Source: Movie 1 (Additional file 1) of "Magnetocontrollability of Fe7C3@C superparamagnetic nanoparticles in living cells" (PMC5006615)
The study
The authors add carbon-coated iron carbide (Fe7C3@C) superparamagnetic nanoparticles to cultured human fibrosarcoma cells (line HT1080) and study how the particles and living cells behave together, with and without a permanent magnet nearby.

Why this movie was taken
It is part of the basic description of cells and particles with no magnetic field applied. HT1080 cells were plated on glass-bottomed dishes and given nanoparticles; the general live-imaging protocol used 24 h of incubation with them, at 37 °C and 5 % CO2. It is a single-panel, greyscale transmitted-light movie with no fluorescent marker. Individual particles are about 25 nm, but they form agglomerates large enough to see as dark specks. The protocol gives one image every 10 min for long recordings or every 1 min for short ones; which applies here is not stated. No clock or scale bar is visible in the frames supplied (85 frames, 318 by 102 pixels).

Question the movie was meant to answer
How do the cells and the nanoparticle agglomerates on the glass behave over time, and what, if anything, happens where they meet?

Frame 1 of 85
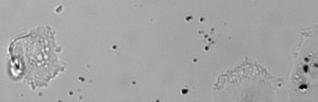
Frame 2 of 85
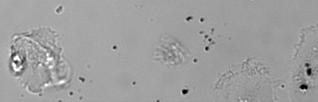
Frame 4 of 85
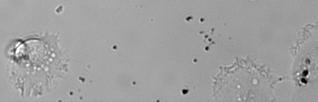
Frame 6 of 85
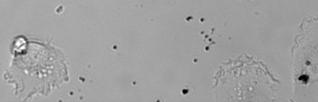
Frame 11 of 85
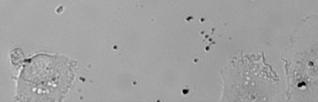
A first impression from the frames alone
The towed body repeatedly switches between rounded and flattened, and is too small for a whole rounded cell. The body is strongly refractile early, pale and granular around frames 10-17, bright at 24, granular around 28-46, bright at 49-53, flattened at 56, granular again at 64, and bright within one interval at 65. An inert dead remnant would not be expected to reverse state this often. It is roughly 40 display pixels across, against about 90 for the rounded middle cell at frames 22-26, so a sphere of that size would hold only about a tenth of the volume. That weakens the 'separate intact cell' option and favours a fragment with its own contractile cortex, a persistent rear bleb or pouch, or a body squeezed rhythmically by the tense rear of its host. Some changes may be focus effects.

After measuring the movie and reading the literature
Lump towed behind a cancer cell changes appearance
In one movie of one crawling cancer cell, a small granular lump stuck to the cell's rear for about 12 hours turned bright and pale several times; what the lump is, and why it changes, cannot be told from this unlabelled recording.

What this movie cannot settle comes first: nothing is labelled, there is no z-stack, and the one shape test lacked a working control. The finding rests on one lump on one cell.

The left cell tows a granular lump at its rear for about 12 hours, at 10 min per frame by Fig. 1's clock. Its appearance does change repeatedly. Contrast in a disc following it swings from 26 to 57 against a background of 1.3, giving five bright and four pale spells, one pair of switches marginal. Some changes take one frame: it dims at 54 and brightens at 65. Specks on the same glass stay steady, so microscope focus is not the cause.

Whether it rounds and flattens is not shown. By eye it is 16-20 pixels wide in both states. Its footprint did not differ detectably, but the positive control failed, so that null cannot be used. It remains coarsely granular, unlike the smooth rounded cell nearby.

The size argument partly holds. A sphere this wide has 5-10 % of the rounded cell's volume, or about 10-20 % of a daughter's. That excludes a healthy whole cell, not a shrunken corpse.

In three frames (5, 6, 8) the host's edge line continues across the lump, and at 75-85 the lump lies inside the host outline as a separate object. I infer something attached outside the cell. Granular remnants exist elsewhere: one in movie 2, one free in movie 4.

Several results oppose the simplest account, that debris brightens when raised onto the host. Clear overlap explains only one of five bright spells; it is bright beside the host at 25-27, 50-53 and 65-74. Contrast fell, rather than rose, when it passed over the host at 75. The movie 2 body, the only comparison measured, made no large switches. Correlations with host size disappear frame to frame. So the cause of the changes is open, and repeated switching was seen in none of five other movies.

The authors' sketch draws the lump as part of the cell; no comment on it was found in the text. Rearward carriage of attached beads is known (PMC5299216); only this lump's repeated changes would be new.

I put attached remnant at 50 %, live fragment 20 %, rear pouch 18 %. The first reader's claim that an inert remnant is unlikely is neither supported nor refuted. Membrane and viability dyes, z-stacks, and photobleaching across the neck would decide.

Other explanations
1. Live anucleate fragment with its own contractile cortex: about 20 %. For: repeated, locally specific changes, some within one interval; the measured loose body does not do this. Against: no rhythm, no clear protrusions of its own, texture unlike a rounded cell; footprint test uninformative.
2. Persistent rear pouch, bleb or uropod-like part of the host: about 18 %. For: never separates in 85 frames; the authors sketch it inside the cell outline. Against: edge line across it in 3 frames; discrete over the host at 75-85. Ordinary blebs are smooth and last minutes (established knowledge).
3. Shrunken whole dying or dead cell: about 10 %. Size excludes a healthy rounded cell, not a corpse.
4. Imaging artefact alone: about 2 %. Global focus excluded.
Host squeezing as the cause: over frames 28-74 refractility correlates with host area (rho 0.57) and length (0.51), but frame-to-frame changes do not significantly (0.26, p 0.08; 0.19, p 0.20). Both rise late and the outline meets neighbours, so coupling is unproven either way. Rear-edge curvature, the first reader's proposed test, was not measured.

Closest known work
Nearest opened: PMC5299216 (passages): beads bound to the lamellipodium of 3T3 fibroblasts are carried rearward with actin flow. Same: an attached external object transported toward the rear. Differs: bead, no towing for hours and no refractility changes in the passages read. Left as new: only this one body's repeated refractility changes, cause unknown.
PMC12849310 (opened, passages): Dictyostelium beads show no net movement with cortical flow; counts against assuming rearward surface transport is universal.
PMC10778383 (opened by keyword only, no match; abstract): induced blebbing in HT1080.
PMC4552846 (abstract only): anucleate fragments of Dictyostelium and leukocytes bleb vigorously, so a living fragment can be active.
PMC7480589 (abstract only): live cells carrying PS-positive vesicles.
PMC5712531 (abstract only): fibroblasts and epithelia can clear dead cells.
No description of a towed body with repeated refractility changes was found, but searches cover only open titles and abstracts.

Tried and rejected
All 40 calls are spent, so the failed and missing tests could not be rerun. Circle fits discarded: they locked onto the host outline (36-px limit at frames 1-5, 24, 75-76), so the apparently larger bright diameter (28 vs 21 px; rho 0.63) is not usable either way. Rounded-cell column extents in a check ran into the neighbour; replaced by reading the rim on a grid. The middle-cell control in a check failed, leaving the footprint null unvalidated. Global focus, duplicated frames and a regular rhythm tested and rejected. Body speed vs refractility: rho 0.26, p 0.02, uncorrected and with tracking jitter. Host length and area coupling lost on differencing. Not measured: rear-edge curvature, frames 77-85, the movie 4 body. Movie 6 (detached cells) offers no comparable crawling cell.

